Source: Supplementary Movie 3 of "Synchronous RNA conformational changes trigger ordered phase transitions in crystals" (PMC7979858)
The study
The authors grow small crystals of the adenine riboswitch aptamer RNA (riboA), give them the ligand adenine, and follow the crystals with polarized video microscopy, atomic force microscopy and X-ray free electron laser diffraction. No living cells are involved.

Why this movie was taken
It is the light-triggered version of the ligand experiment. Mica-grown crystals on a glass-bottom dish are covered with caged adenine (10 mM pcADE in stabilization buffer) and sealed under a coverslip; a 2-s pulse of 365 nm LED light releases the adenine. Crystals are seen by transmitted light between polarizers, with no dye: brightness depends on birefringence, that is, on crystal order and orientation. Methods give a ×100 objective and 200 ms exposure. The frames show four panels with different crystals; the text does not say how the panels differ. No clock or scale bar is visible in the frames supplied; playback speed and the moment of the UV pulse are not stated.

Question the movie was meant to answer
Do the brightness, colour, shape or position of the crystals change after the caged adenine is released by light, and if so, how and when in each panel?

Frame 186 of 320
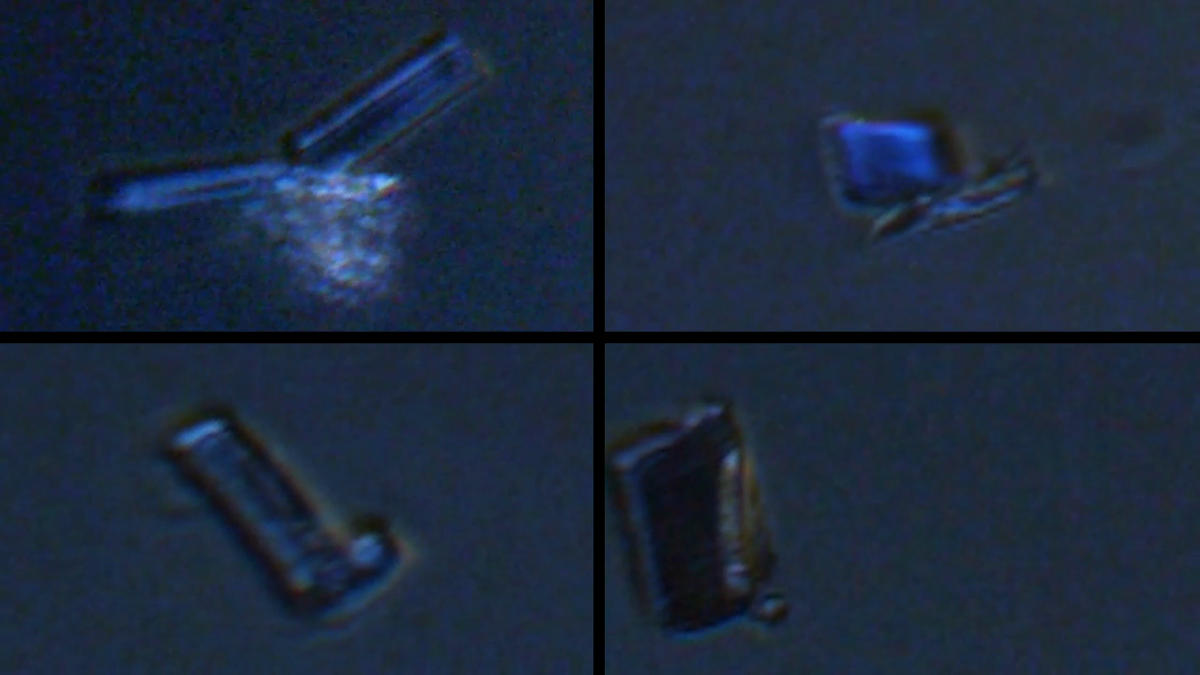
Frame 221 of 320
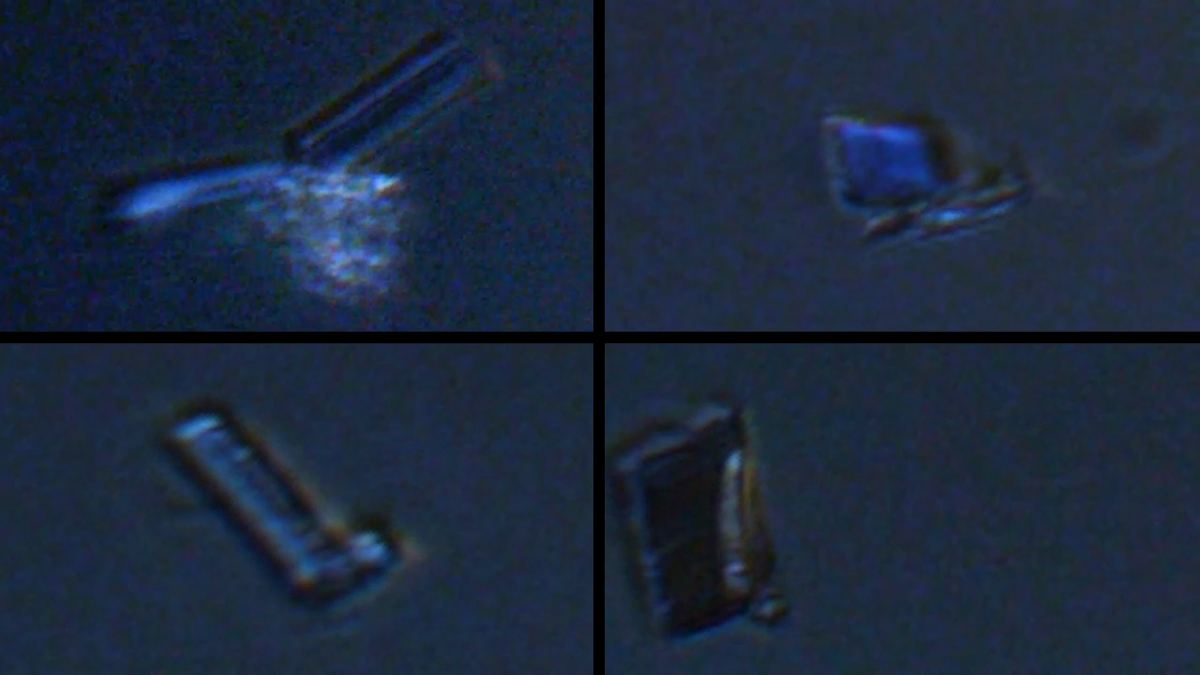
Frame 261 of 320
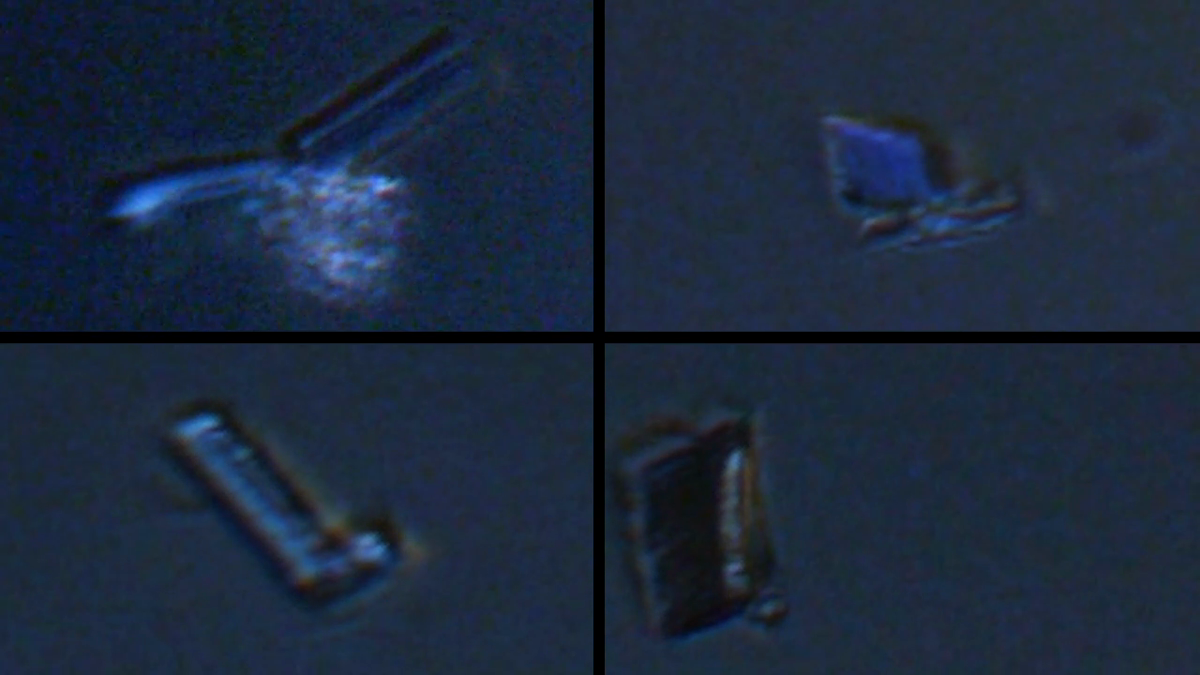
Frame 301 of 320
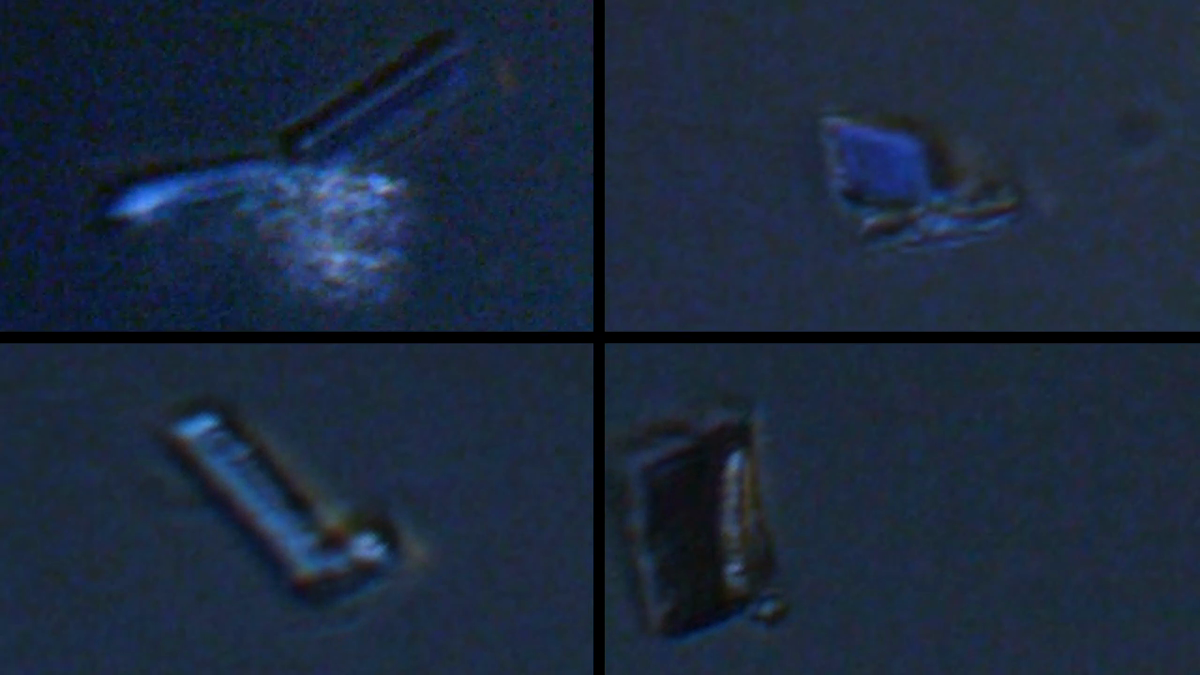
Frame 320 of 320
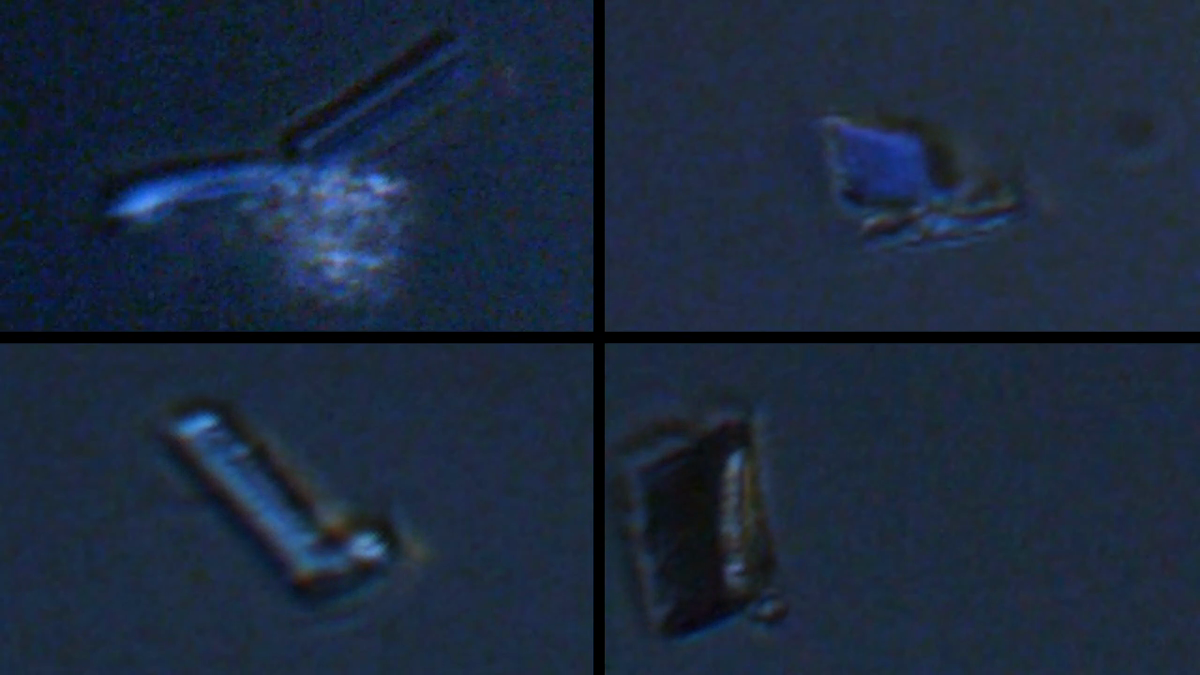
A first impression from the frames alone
A straight RNA crystal becomes a lasting curved one without visible fracture. Seen: from about 192 the free end curls while the joined end stays put, and the bend persists from about 250 to the end. The rod stays continuous and birefringent, brightest in the curled part. Inference: one side of the rod has changed length more than the other, like a two-layer strip, because of partial conversion, surface attachment or uneven ligand. A smooth permanent bend means this soft, solvent-rich lattice can carry a large strain gradient, and that the mismatch did not relax within the movie.

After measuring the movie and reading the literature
An RNA crystal rod bends and stays curved
In one movie, one rod-shaped RNA crystal held at one end becomes curved after light releases its ligand and still looks curved, with no visible break, when the movie ends; why it bends is untested.

Adenine riboswitch crystals change lattice when the RNA binds adenine, with cell lengths altering by 4 to 16% along some axes. A crystal converting unevenly should strain. The question was whether one rod, held at one end by a cluster, bends and stays bent.

First, what is missing: no 3D view, no diffraction across the rod, no flash without ligand, and no repeat. Everything below is one rod in one movie, seen in projection.

Seen: after the flash the rod stays nearly straight to about frame 118 (sagitta 0.9 px). It darkens, its tip fringe moves outward, and its outline bows slightly the opposite way (-3.5 px, frames 131-166). It is straight at about 179-190, then curls, reaching +4.8 px by 215-226 and 4.3-5.5 px afterwards, with the free third at 18-20 degrees and the joined third at 8-9. A second upper-edge feature agrees on the late angles, with an intermediate value in the middle, so the turn is spread out. The two features disagree on whether the late curve shrinks or grows slightly. The lower edge could not be traced. Cluster drift is below 0.3 px to frame 221. The neighbouring rod looks straight, but its early numerical trace failed, and the panel-3 rod is undecided. The reader's observation is confirmed for the projected shape; the earlier reverse bow is an addition, less certain because the rod was dim.

Interpretation: as the rod curls, the free part brightens (84 to 110) and the middle dims (73 to 52). Between polarizers this fits an optic axis turning along one crystal, though tilt, thickness or uneven conversion could contribute. The free part also narrows and the tip moves out and back, so twist or tilt is mixed in. If purely in plane, the edges would differ in length by about 5-6%, which the cell changes could supply (inference). A two-layer mechanism, clamp stress, uneven ligand, successive transitions and light damage are all untested, and whether the mismatch is locked in or the lattice has yielded cannot be told. No visible fracture does not mean none.

The other movies show a square plate and a colour map, so they do not test it. The paper mentions shape changes and fractures and calls this movie a physical manifestation of the transition, but its text and the figures showing this experiment do not report bending. The nearest opened paper, PMC8256710, describes motion and fractures in the same crystals and compares them with jumping crystals. Phase-transition bending is established in small-molecule crystals. This is probably a single new example of a known behaviour in an unusual material.

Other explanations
For the shape: 1) mainly twist or out-of-plane curl whose projection looks curved (about 20%): for, tip shift, narrowing, blurred patch under the curl; a straight rod only tilting would project straight. 2) Two overlapping straight crystals separating (about 5%): against, one-piece upper outline and gradual angles; for, inner lines inside the rod and an unconfirmed lower edge; not excluded without 3D. 3) Focus or contrast artefact (about 5%): against, two upper-edge features agree and the neighbouring rod looks straight; for, both features lie on the same side, and the reverse bow is measured when the rod is dim. For the cause of a real bend: 4) push from the cluster or attachment, or flow (about 20%): against, cluster drift under 0.3 px until frame 221, when most bending is done; for, the rod is clamped there and that region moves by 241. 5) UV damage or heating without ligand (about 10%): no control; the delay after the flash is only weak evidence against it. 6) Other or unknown (about 25%).

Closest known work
Nearest opened: PMC8256710 (passages): same RNA crystals; strain released as crystal motion and stress fractures, likened to "jumping crystals", fractures later annealing. What is left as new: a sustained curve in one clamped rod without visible fracture. PMC9424638 (passages): same caged-adenine method; waves of transition, cracking, motion, a small crystal immobilized on one edge by a cluster; no bending in passages found; its videos were not seen and could contain it. PMC8248999 (passages): the transition crosses larger crystals over about 10 s; cracks and fissures; no bending found. PMC7862269 (passages): coronene nanofibres bend sharply at a phase transition; small molecule, thermal, ultrafast. Not opened, search openings only: PMC9019062, PMC5903420, PMC12663308 (light-driven bending of molecular crystals). PMC5502819 was unavailable.

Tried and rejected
Quadratic fits to the raw edge: unstable when the rod was dim; late curvature term about 5-13 against 1-4.5 early, so same direction but poor. Lower-edge traces: jumped between lines, no confirmation. Control-rod traces: early parts on the window limit, not usable as numerical baselines. Drift or splice as cause of the curl: rejected. Simple tilt of a straight rod: rejected as sole cause by the spread-out turn. Scaling to microns or seconds: not done, no scale bar or clock and repeated early frames. No call was left to redo the controls.

